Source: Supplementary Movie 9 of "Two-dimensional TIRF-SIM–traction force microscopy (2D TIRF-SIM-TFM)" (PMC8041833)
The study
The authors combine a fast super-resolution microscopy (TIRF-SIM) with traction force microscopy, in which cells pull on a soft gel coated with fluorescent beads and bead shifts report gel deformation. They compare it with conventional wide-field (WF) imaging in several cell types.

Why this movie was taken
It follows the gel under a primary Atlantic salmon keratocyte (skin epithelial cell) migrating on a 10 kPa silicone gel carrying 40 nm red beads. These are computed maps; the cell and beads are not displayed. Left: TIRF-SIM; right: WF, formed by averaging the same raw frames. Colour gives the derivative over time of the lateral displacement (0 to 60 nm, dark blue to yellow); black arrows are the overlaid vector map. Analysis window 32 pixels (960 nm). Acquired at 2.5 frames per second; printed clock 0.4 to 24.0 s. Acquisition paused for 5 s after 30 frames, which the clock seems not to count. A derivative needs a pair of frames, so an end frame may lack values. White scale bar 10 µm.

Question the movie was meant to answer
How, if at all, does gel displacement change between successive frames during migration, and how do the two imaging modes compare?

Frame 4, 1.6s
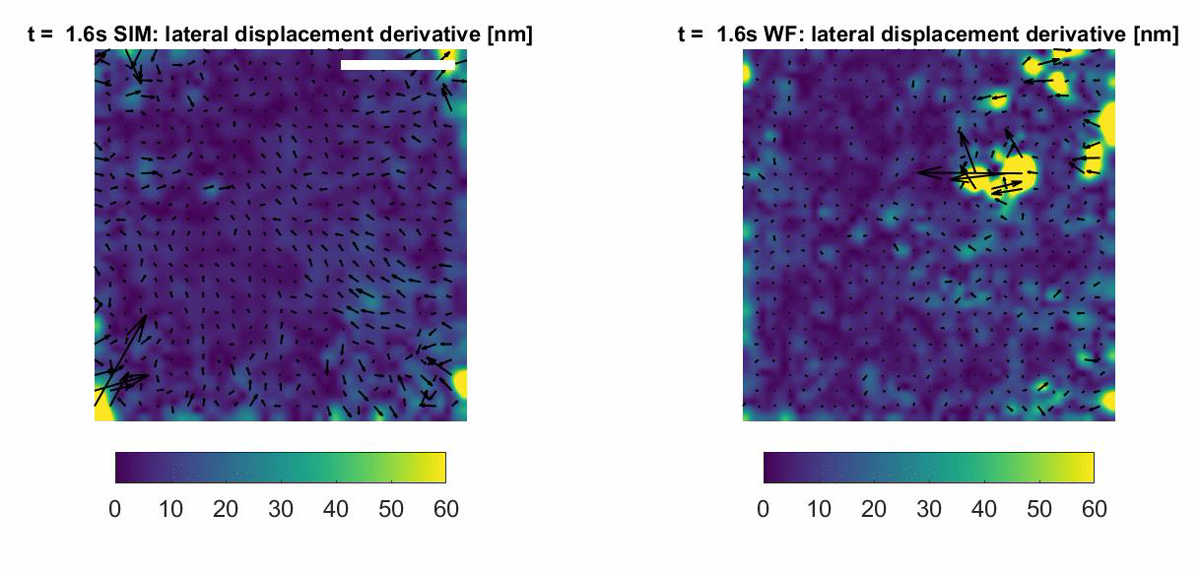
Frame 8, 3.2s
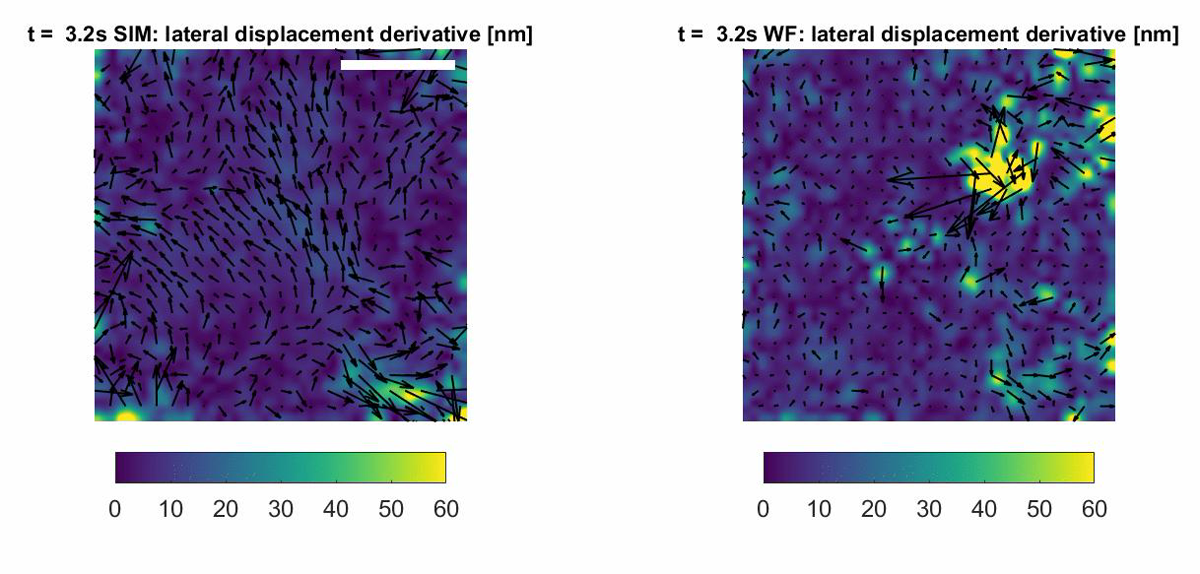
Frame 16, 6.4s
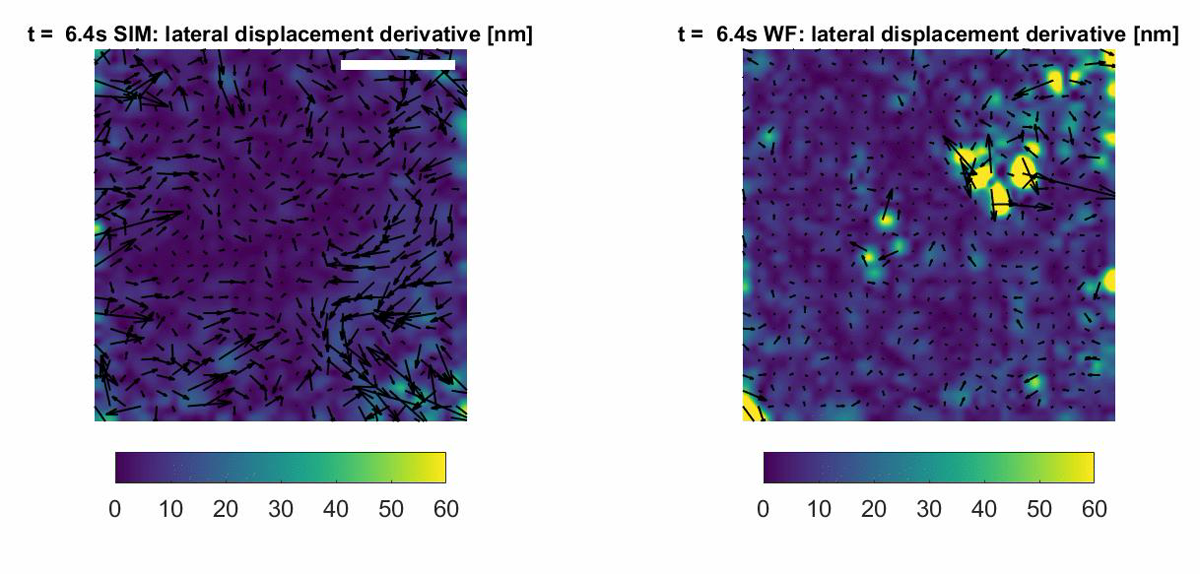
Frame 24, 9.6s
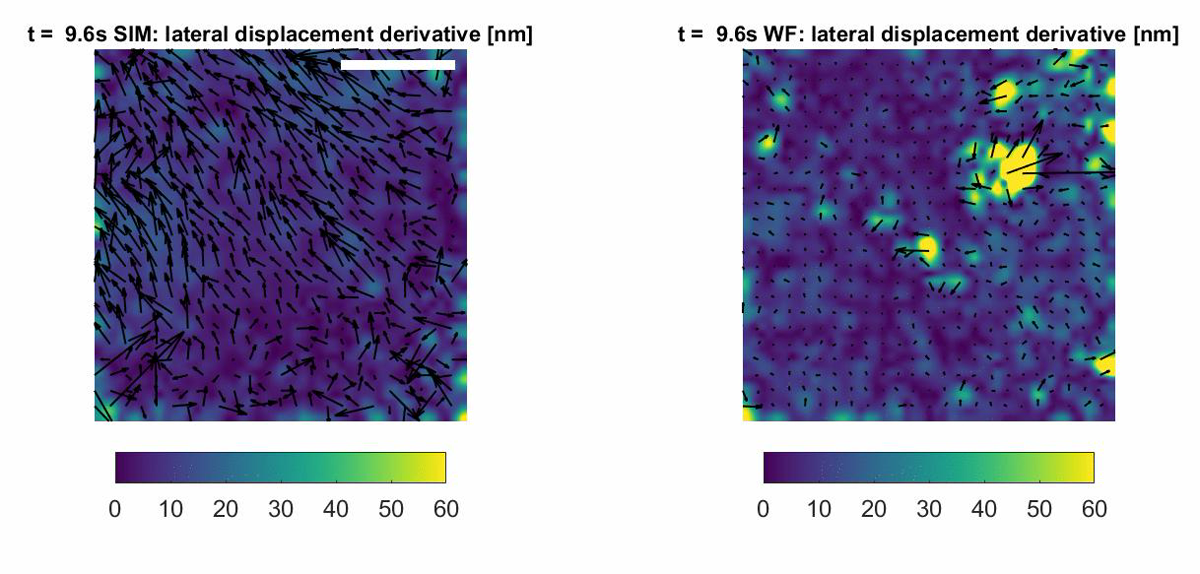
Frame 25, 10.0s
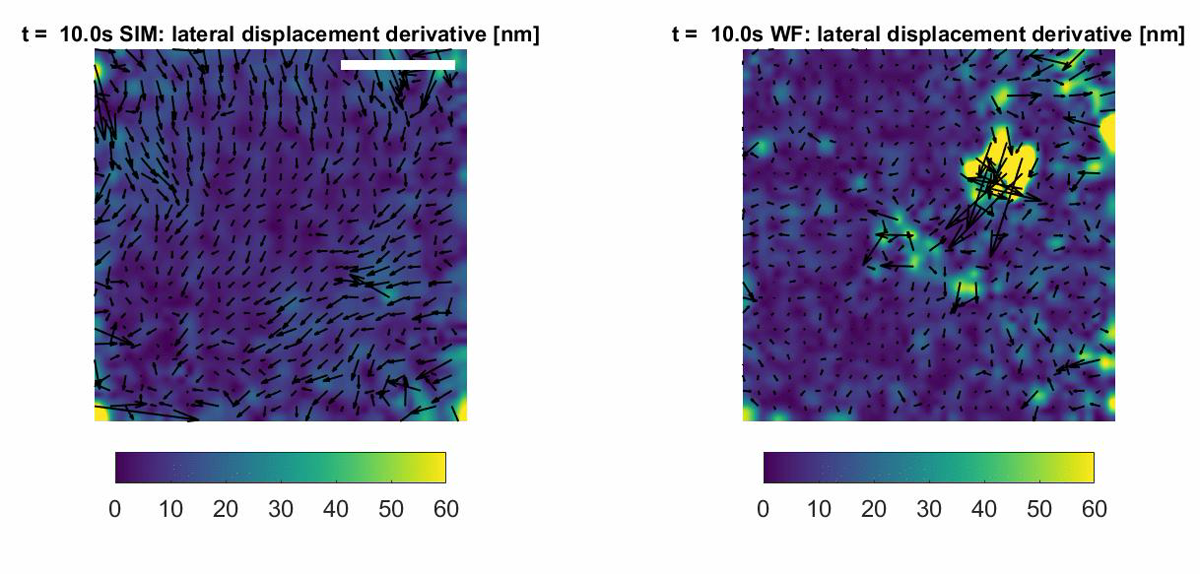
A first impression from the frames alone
Rear right corner releases in separated pulses while loading ahead of it stays smooth (stick-slip of trailing adhesions?). Seen: SIM shows an outward patch behind the right wing by 3.2 s. The corner is nearly quiet at 12.4-13.6 s, an outward band returns at 14.8 s, and outward motion is strong again at 17.6-19.2 s. WF is raised at the same corner at 3.2 and 17.6 s. From the earlier notes (companion bead motion, shared shift removed): steps reach about 8-20 nm during pulses and 1-3 nm while the corner holds, with no reversal, and flank loading ahead stays at about 4-8 nm per frame. Inference: trailing adhesions hold while the cell glides and then yield in groups, so smooth gliding hides load-and-fail cycles at one corner. The left rear shows no comparably strong pulse, but it lies near the field margin. A moving traction field alone would give steady recoil, so the unevenness needs an explanation.

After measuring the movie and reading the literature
Gel behind one cell corner recoils in bursts
In one gliding fish skin cell, the gel behind one of its two rear corners sprang back in three bursts of about two seconds separated by slower recoil; why it did so was not tested.

Counts first: three bursts, at one of two rear corners, in one cell. No adhesion marker was imaged, and the only causal test available, rear-edge motion, matched two of the three bursts. The timing is therefore shown; the cause is not.

A keratocyte pinches the gel inward under its wings, and gel left behind should spring back as the cell passes. Movie 9 shows this poorly, but the beads of the same cell in Movie 7 can be tracked. Against cell-free gel, outward recoil behind the right rear corner averaged 12.7 nm per 0.4 s at 2.0-3.2 s, 2.4 from 4.8 to 11.6 s, 1.7 at 12.4-14.0 s, 7.3 at 14.4-16.0 s and 10.4 at 17.6-19.2 s. The uncounted 5 s pause added 18.6 nm, about 1.4 per 0.4 s. Matched zones behind the cell had an SD of 1.2-1.5 nm and no persistence; the WF panel agreed (r=0.96) but shares the raw frames. Movie 10, the authors' own analysis of the same beads, has strong rear patches at matching times. The first reader's frames and sizes hold, except that 'holding' is slow creep and loading ahead is only roughly constant, about 4 then 8 nm.

The cause is less clear. The membrane tip retracted fast in bursts one and three, giving r=0.79 with recoil in one strip. But it barely moved in burst two and moved more in the quiet period just after the pause. Without burst one, r is about 0.47 and not significant. A neighbouring tip strip and the mid-rear strip show no significant correlation, and the neighbour retracted once with no burst. Front advance is uncorrelated with recoil, yet highest in burst one, when inward loading also peaks. Uneven adhesion failure remains my best guess at about 60%; a contraction burst that triggers release stands at about 25%. Repeating stick-slip cycles are not established.

The paper calls this derivative noise-dominated, reports contraction and relaxation near the lateral edge, and displays the first recoil patch in Fig. 3e. I found no time course or bursts there; Supplementary Fig. 3 was read as a caption only. Trailing adhesions and rear detachment in keratocytes are discussed in papers I opened, and stick-slip gait is, from memory, published. What is left as new is the timing of recoil at one corner, a new case of a known kind. Vinculin or paxillin imaged with beads, in several cells with both wings in view, would decide the cause.

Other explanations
1. Contraction or calcium-driven traction burst that pulls adhesions off: about 25%. Flank loading is highest in burst 1 (8.4 nm) and both front strips advance most in that bin (3.1 and 4.2 px). Against: overall recoil-loading r=-0.14, p=0.28, and loading is low in bursts 2-3, although the fixed-path flank measure is compromised then. No myosin or calcium signal was imaged.
2. Smoothly moving traction field plus whole-cell speed change: about 10% as sole cause. Front advance does not correlate with recoil (r=0.05, p=0.87; r=0.29, p=0.33), but with 13 bins and its maximum at burst 1 a contribution is not excluded. No forward simulation of a translated field was run.
3. Drift, focus or reconstruction noise: about 5%. Drift steps mostly under 7 nm and matched strips lack bursts.
4. Patchy gel coating or adhesion met by a smoothly peeling margin: a variant of the best explanation, not separable here.
5. Left-right alternation: not testable. Left rear 4.4 +/- 3.0 nm per frame with one brief rise at steps 43-44 (14, 10 nm); r with right 0.07 in a projection that captures little of the left motion.

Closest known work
Nearest opened: PMC8041833 (source, opened): same cell, recoil and contraction at the lateral edge already reported; left as new is only the uneven timing of recoil at one corner.
PMC3086868 (Barnhart 2011, opened at selected passages): large elongated keratocyte adhesions at the trailing edge; no gel recoil bursts in those passages. It cites 'Bipedal locomotion in crawling cells' (Barnhart 2010), which from memory reports alternating rear retraction with stick-slip; not found or opened.
PMC6050267 (Okimura 2018, opened at selected passages): traction at left and right trailing ends, and stress-fibre ends that should detach at the rear; no burst timing there. It cites Burton 1999 and Doyle 2004, neither opened (a guessed id failed).
PMC6396918 (keratocyte pairs) and PMC8666840 (Dictyostelium fan-shaped cells): search openings only; different questions.

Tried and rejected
Movie 9 colour decode: contaminated by arrows; it did not reproduce a clean trace. First combined SIM+WF tracking returned nothing; repeated per panel. Fixed regions mixed loading and recoil as the boundary advanced; replaced by a co-moving zone drawn after seeing the data. Fixed-intensity edge thresholds jumped between folds; replaced by a normalised threshold. Right-margin control is noisy and moves -15 nm over the pause. Not run: a known-displacement injection test and a simulated translating traction field. The pause step, about 65 nm of flank loading, served as a visible positive control. Literature searches did not find the classic keratocyte traction papers. My first draft overstated the edge match: it placed the later fast retraction at the wrong times and missed that burst 2 has none; corrected here.

